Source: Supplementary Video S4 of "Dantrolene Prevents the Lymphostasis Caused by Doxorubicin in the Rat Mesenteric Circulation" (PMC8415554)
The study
The authors expose a loop of mesentery in isoflurane-anaesthetised young female Sprague-Dawley rats and film single lymph vessels at high speed. They test how doxorubicin, a chemotherapy drug linked to lymphedema risk, and dantrolene, a ryanodine receptor (RYR1) antagonist, act on lymph flow.

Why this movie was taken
It is the combined-drug condition. Dantrolene (10 µmol/L) bathed the mesentery for 20 min before, and continuously after, doxorubicin was infused into the tail vein (10 mg/kg over 2 min). The companion movies are drug-free, doxorubicin-only and dantrolene-only. This is a single greyscale transmitted-light view with no fluorescent marker; cells carried in the lymph are tracked by software to measure velocity and direction, together with vessel diameter. Capture was at 300 frames per second; playback speed, exact time after infusion and scale are not given, and the proximal end of the vessel is not marked.

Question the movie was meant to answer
How do the lymph cells move in the vessel, in speed and direction, under this combined treatment?

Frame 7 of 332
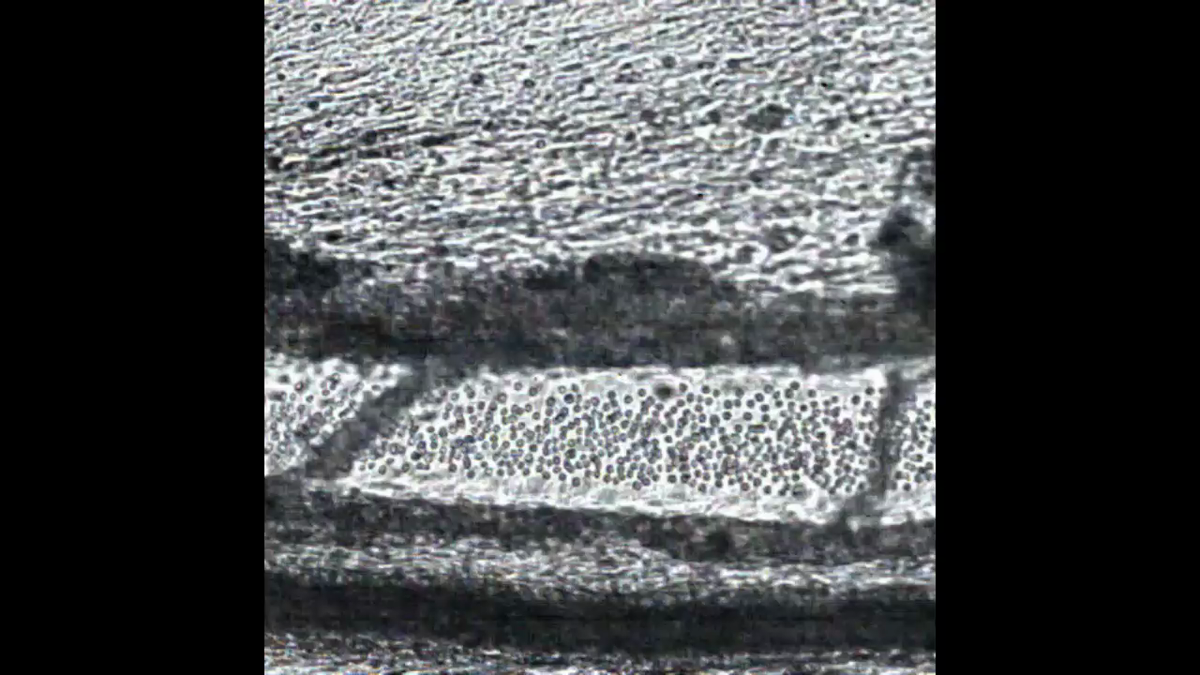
A collecting lymphatic of the rat mesentery carries lymph densely loaded with small round cells, most likely lymphocytes, between what appear to be blood vessels: dark, grainy strips whose contrast probably comes from red cells absorbing light. Two narrower dark bands cross the lymphatic and seem to join the flanking strips, so they are more likely small blood vessels than lymphatic valves.

In collecting lymphatics generally, muscle cells in the wall fire spontaneous action potentials; calcium entry and store release trigger contraction, and one-way valves turn each squeeze into net forward flow, with some backflow between beats. Doxorubicin can open ryanodine receptors, leaking stored calcium and holding the muscle tonically constricted, which would weaken this pump. Dantrolene should block that leak, so the test is whether the cells still advance, and in which direction, when both drugs are present.

The vessel is now open, its lumen several tens of cell widths long and roughly a dozen or more across, with no focal constriction. Cells crowd the central lumen and thin out toward the walls, especially the lower one. They look round and separate, but at 300 frames per second even moving cells can stay sharp, so speed, direction and contractile phase cannot yet be judged.

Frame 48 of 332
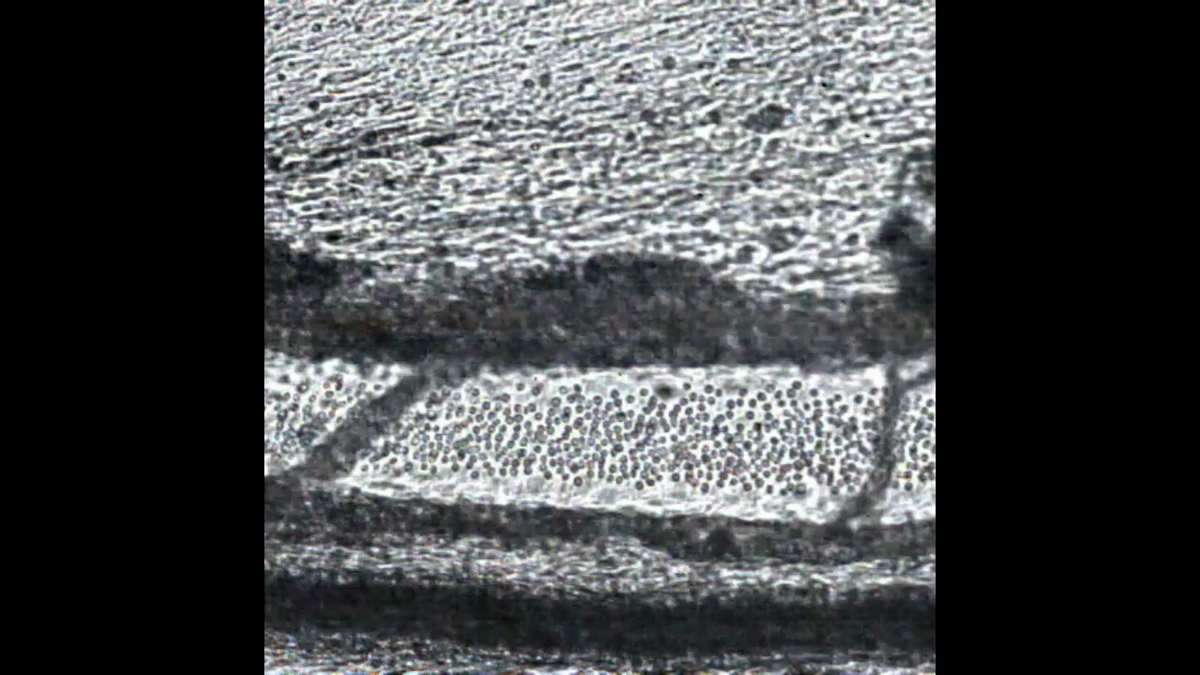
The lymph is close to standstill. Cells that can be followed near both edges of the packed lumen keep their neighbours and creep by less than about half a cell diameter, away from the oblique crossing vessel and toward the steeper one. A dark spot on the upper wall stays put, so the cells move relative to the wall. Mid-lumen cells are too crowded to match individually, but no fast central stream is evident.

The lumen keeps its width, so the muscle is not visibly contracting. The vessel could be in a pause between beats, when lymph slows or is about to reverse, or the drugs could have weakened its pump. If every captured frame is shown, this interval is only about 0.14 s, too short to decide.

The steep crossing vessel's side branch darkens, and the grain inside both crossing vessels changes, probably as red cells pass. This strengthens their identification as blood vessels, with blood still moving beside nearly still lymph.

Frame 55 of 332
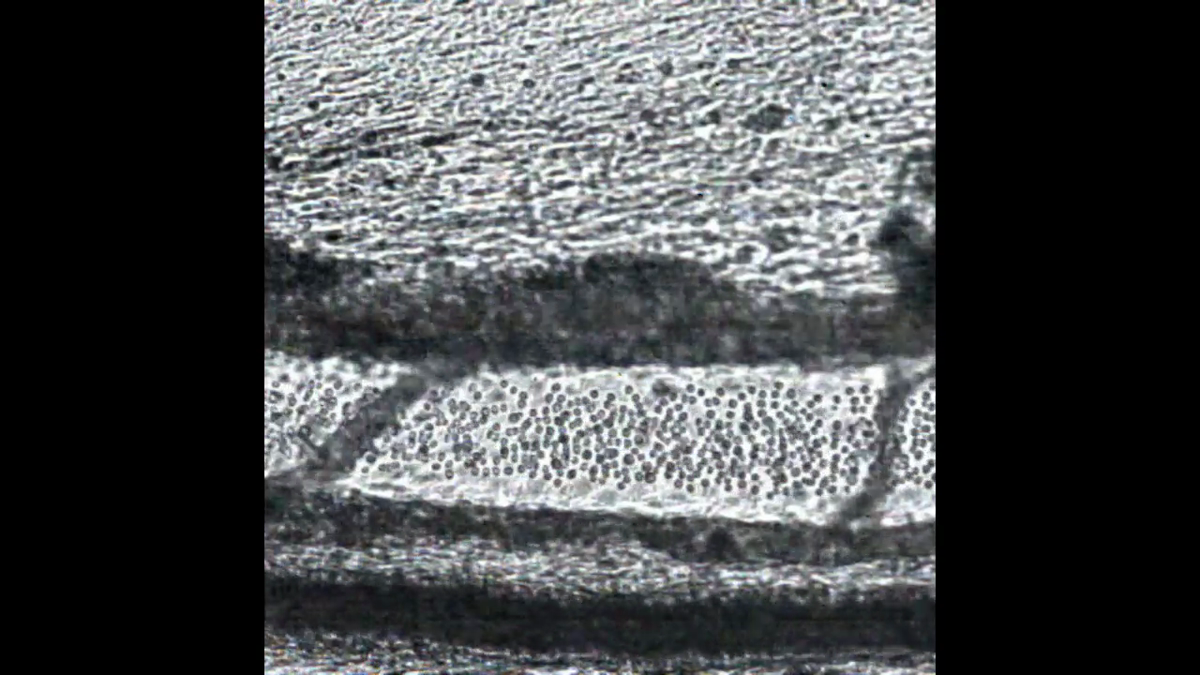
The lymph leaves its near-standstill and starts flowing the other way, toward the oblique crossing vessel, while the segment itself begins to widen. Cells speed up from the first steps of the interval, and edge cells that can still be matched end about two cell diameters away. One darker cell nearer mid-lumen seems to travel farther, as expected when wall drag slows the outer layers. The lower wall slides outward, so the lumen gains about 2% in width, mostly in the last few steps.

The earlier lull therefore looks like a turning point between flow phases, and lymph is not simply stalled under the two drugs. A wall that yields outward is not squeezing, so the push probably comes from elsewhere: a neighbouring segment contracting, or a breath or gut movement that pushes lymph in or reshapes the mesentery. With the proximal end unmarked, this could be forward flow or backflow. If every captured frame is shown and the cells are 6–8 µm lymphocytes, the edge speed is roughly 1 mm/s.

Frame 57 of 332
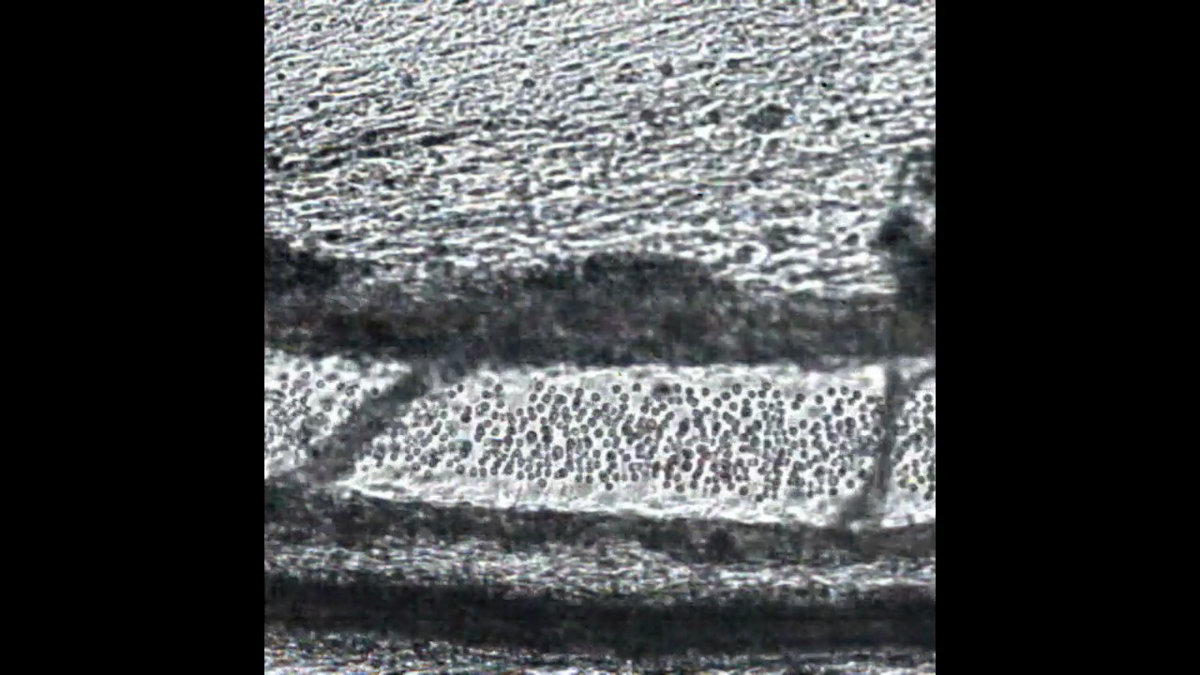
The lymph is still accelerating toward the oblique crossing vessel, so the reversal has become a definite flow phase rather than a brief wobble. A small group of upper-edge cells beside the steep crossing vessel keeps its pattern while travelling about two cell diameters, with more of that distance covered in the second half. Matched lower-edge cells move less, roughly one to one and a half diameters, probably because they sit in slower layers near the wall. Mid-lumen cells no longer match reliably, as expected if they now shift by more than their spacing.

With the same assumptions as before, edge speed has risen to about 2 mm/s. The lumen widens by a further 1% or so, mainly because the lower wall bows outward, so the segment is being distended while the flow speeds up. That fits pressure arriving from outside this segment, and not contraction within it. Whether dantrolene preserved this drive cannot be told without the companion movies.

The steep vessel's dark column thins and its side branch pales, probably from uneven red cell passage.

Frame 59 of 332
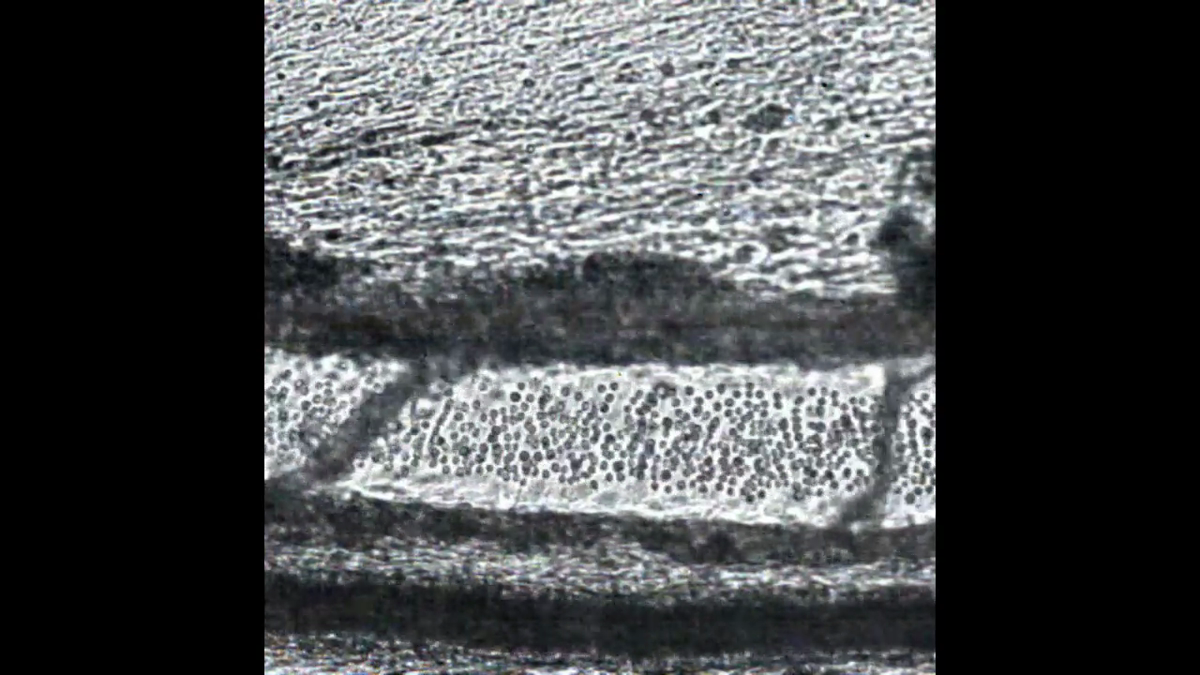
The lymph keeps flowing toward the oblique crossing vessel, but its acceleration has eased, at least near the walls. Upper-edge cells beside the steep crossing vessel keep their pattern while advancing about two cell diameters, split almost evenly between the two halves of the interval. Matched lower-edge cells move roughly one and a half diameters, so the slower layer along that wall persists. Edge speed therefore holds near 2 mm/s under the earlier assumptions. The crowded central cells still cannot be matched, so the peak speed is unknown.

In a vessel this narrow, viscosity dominates and flow follows the pressure difference within milliseconds. The earlier speeding-up therefore probably reflected a rising pressure difference, which is now nearly steady. The lumen is now about 5% wider than in the lull and is gaining width at about its fastest so far. Fast flow and fast distension together suggest that lymph entering from beyond this segment is filling it. Two frame steps are too few to call this the peak.

The steep vessel's side branch darkens again, consistent with red cells returning intermittently.

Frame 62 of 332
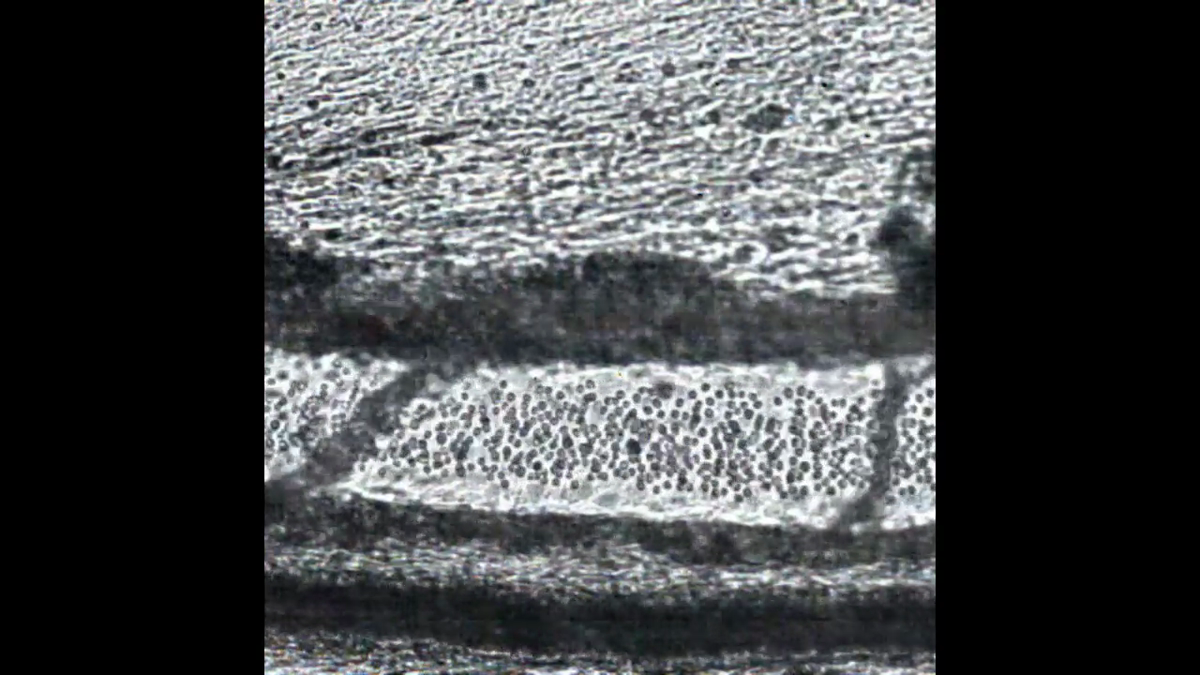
The flow toward the oblique crossing vessel is now past its fastest point so far, at least near the walls. One upper-edge cell and its neighbours advance about two to two and a half diameters over three steps, covering slightly less with each step. Matched lower-edge cells cover only about one and a half, so both layers average less per step than before. Edge speed drifts from about 2 toward 1.5 mm/s under the earlier assumptions, without reversing.

The driving pressure difference is therefore probably falling. The lumen still widens, reaching about 6% above its width in the lull, but it gains less with each step, so filling and flow ease together. If every captured frame is shown, the rise and easing took only about 40 ms. Lymphatic muscle in other preparations typically contracts over hundreds of milliseconds or more, so this weakens the idea that a neighbouring beat set the whole pulse. A breath, a valve event or a pulse from nearby arteries could act faster. If frames were skipped, a neighbouring contraction remains plausible.

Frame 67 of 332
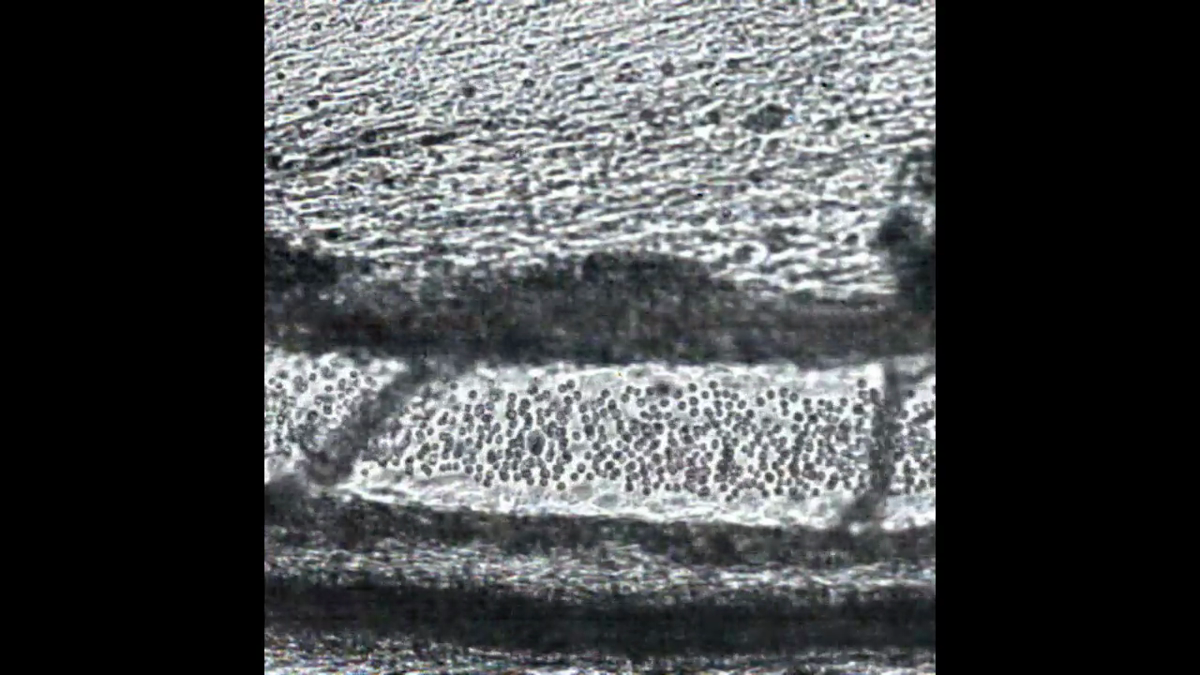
The lymph brakes toward another near-standstill, still heading for the oblique crossing vessel. Upper-edge cells keep their pattern and advance about two diameters over five steps, slowing from roughly half a diameter in the first to about a quarter in the last. A large dark mid-lumen cell can probably be followed too. It covers nearly twelve diameters and slows in parallel, giving the first usable estimate of central flow: several times the edge speed, falling from roughly 7 to about 2 mm/s under the earlier assumptions. The central core is therefore sheared past the slow wall layers.

Layers slowing together suggest that the driving pressure difference is collapsing. The lumen is now about 7% wider than in the lull and has almost stopped widening, so distension ends as the flow does. The stretched wall may now be pushing back against the incoming lymph. From start to near-stop, the pulse lasts only about 60 ms if no frames were skipped, which keeps a breath, an arterial pulse or a valve event plausible; repetition at heart rate would favour the artery. The direction of net transport is still unknown.

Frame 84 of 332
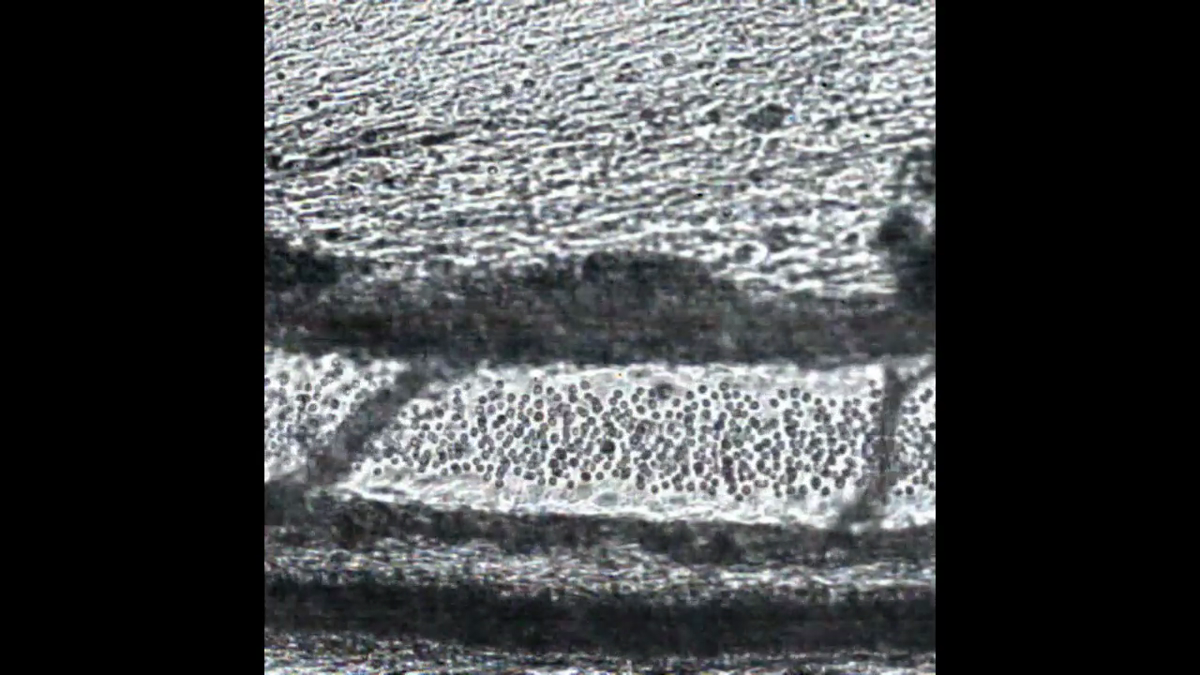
The lymph stops and then reverses, so cells now stream away from the oblique crossing vessel toward the steep one. The large dark mid-lumen cell first coasts about four more diameters the old way, pauses for roughly three to five frames, then returns about twelve diameters, fastest at the end. Upper-edge cells turn around almost together with it but return only about two diameters, and lower-edge cells slightly less, so wall drag still shears the layers. With the earlier assumptions, central speed reaches roughly 4 mm/s.

The lumen reaches its greatest width, about 7% above the lull, as the cells stop, and it begins to narrow as they turn back. The return is therefore probably driven by the distended wall and surrounding tissue recoiling, although a fading outside pressure or slow active squeezing could look similar. Under the two drugs, flow in this segment is back-and-forth here.

The completed phase toward the oblique vessel lasted about 75 ms if no frames were skipped. A breath, an arterial pulse or a valve event could act that fast, and one turnaround cannot establish a rhythm or net transport.

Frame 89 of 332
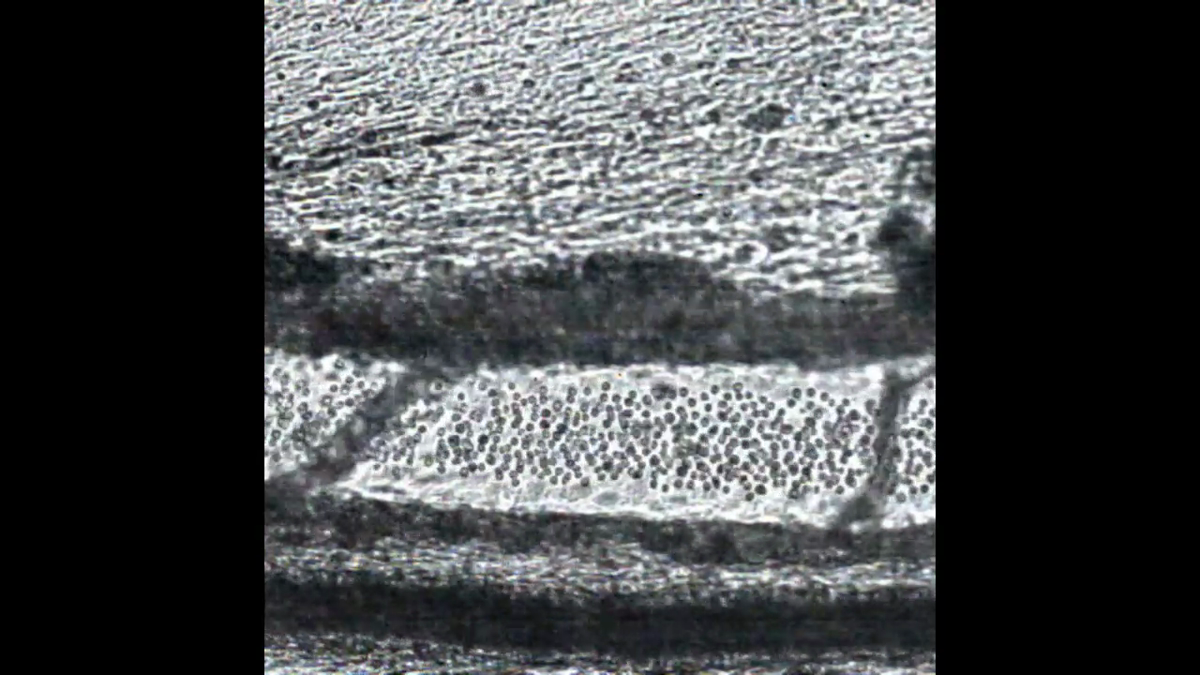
The lymph keeps running toward the steep crossing vessel, and the newly reversed flow is levelling into a sustained stream. The large dark mid-lumen cell advances nearly two diameters in each of the first two steps, about 4 mm/s under the earlier assumptions, then can no longer be singled out. Matched upper-edge cells cover about two diameters over all five steps and lower-edge cells a little over one and a half, at nearly even pace. The core therefore runs several times faster than the wall layers, as in the opposite phase.

Because speed follows pressure almost instantly here, even edge motion suggests that the driving pressure difference is roughly holding, with no braking yet. The lower wall moves back inward and the lumen narrows steadily, from about 6% to 5% above its width in the lull. The steady narrowing and steady outflow fit elastic recoil of the distended segment. Nothing in this interval alone excludes a remote pressure change doing the same.

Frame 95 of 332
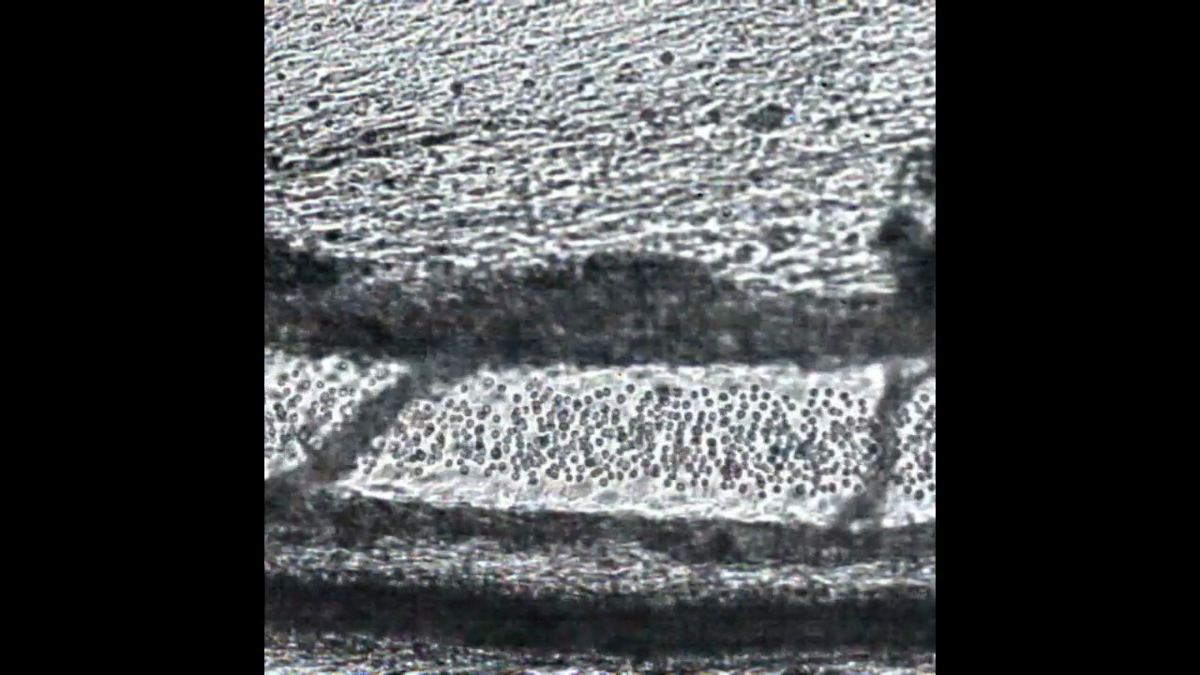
The lymph keeps streaming toward the steep crossing vessel at a nearly constant pace, so the reversed flow is on a plateau. Matched upper-edge cells keep their pattern and advance a little over two diameters in six almost equal steps; lower-edge cells cover nearly two. A large dark mid-lumen cell, possibly the one lost earlier, can probably be followed from the second frame. It gains just under two diameters per step, about 4 mm/s under the earlier assumptions, with perhaps slight easing.

The lumen continues to narrow at the same even rate, to about 3–4% above its width in the lull. A constant rate of narrowing with a constant outflow is what a recoiling segment would give. The opposite phase rose and collapsed quickly, whereas this one stays flat about 70 ms after turnaround, so filling was quicker than emptying. Adding up the intervals, upper-edge cells have retraced a little over half of their outward path, so net transport remains open.

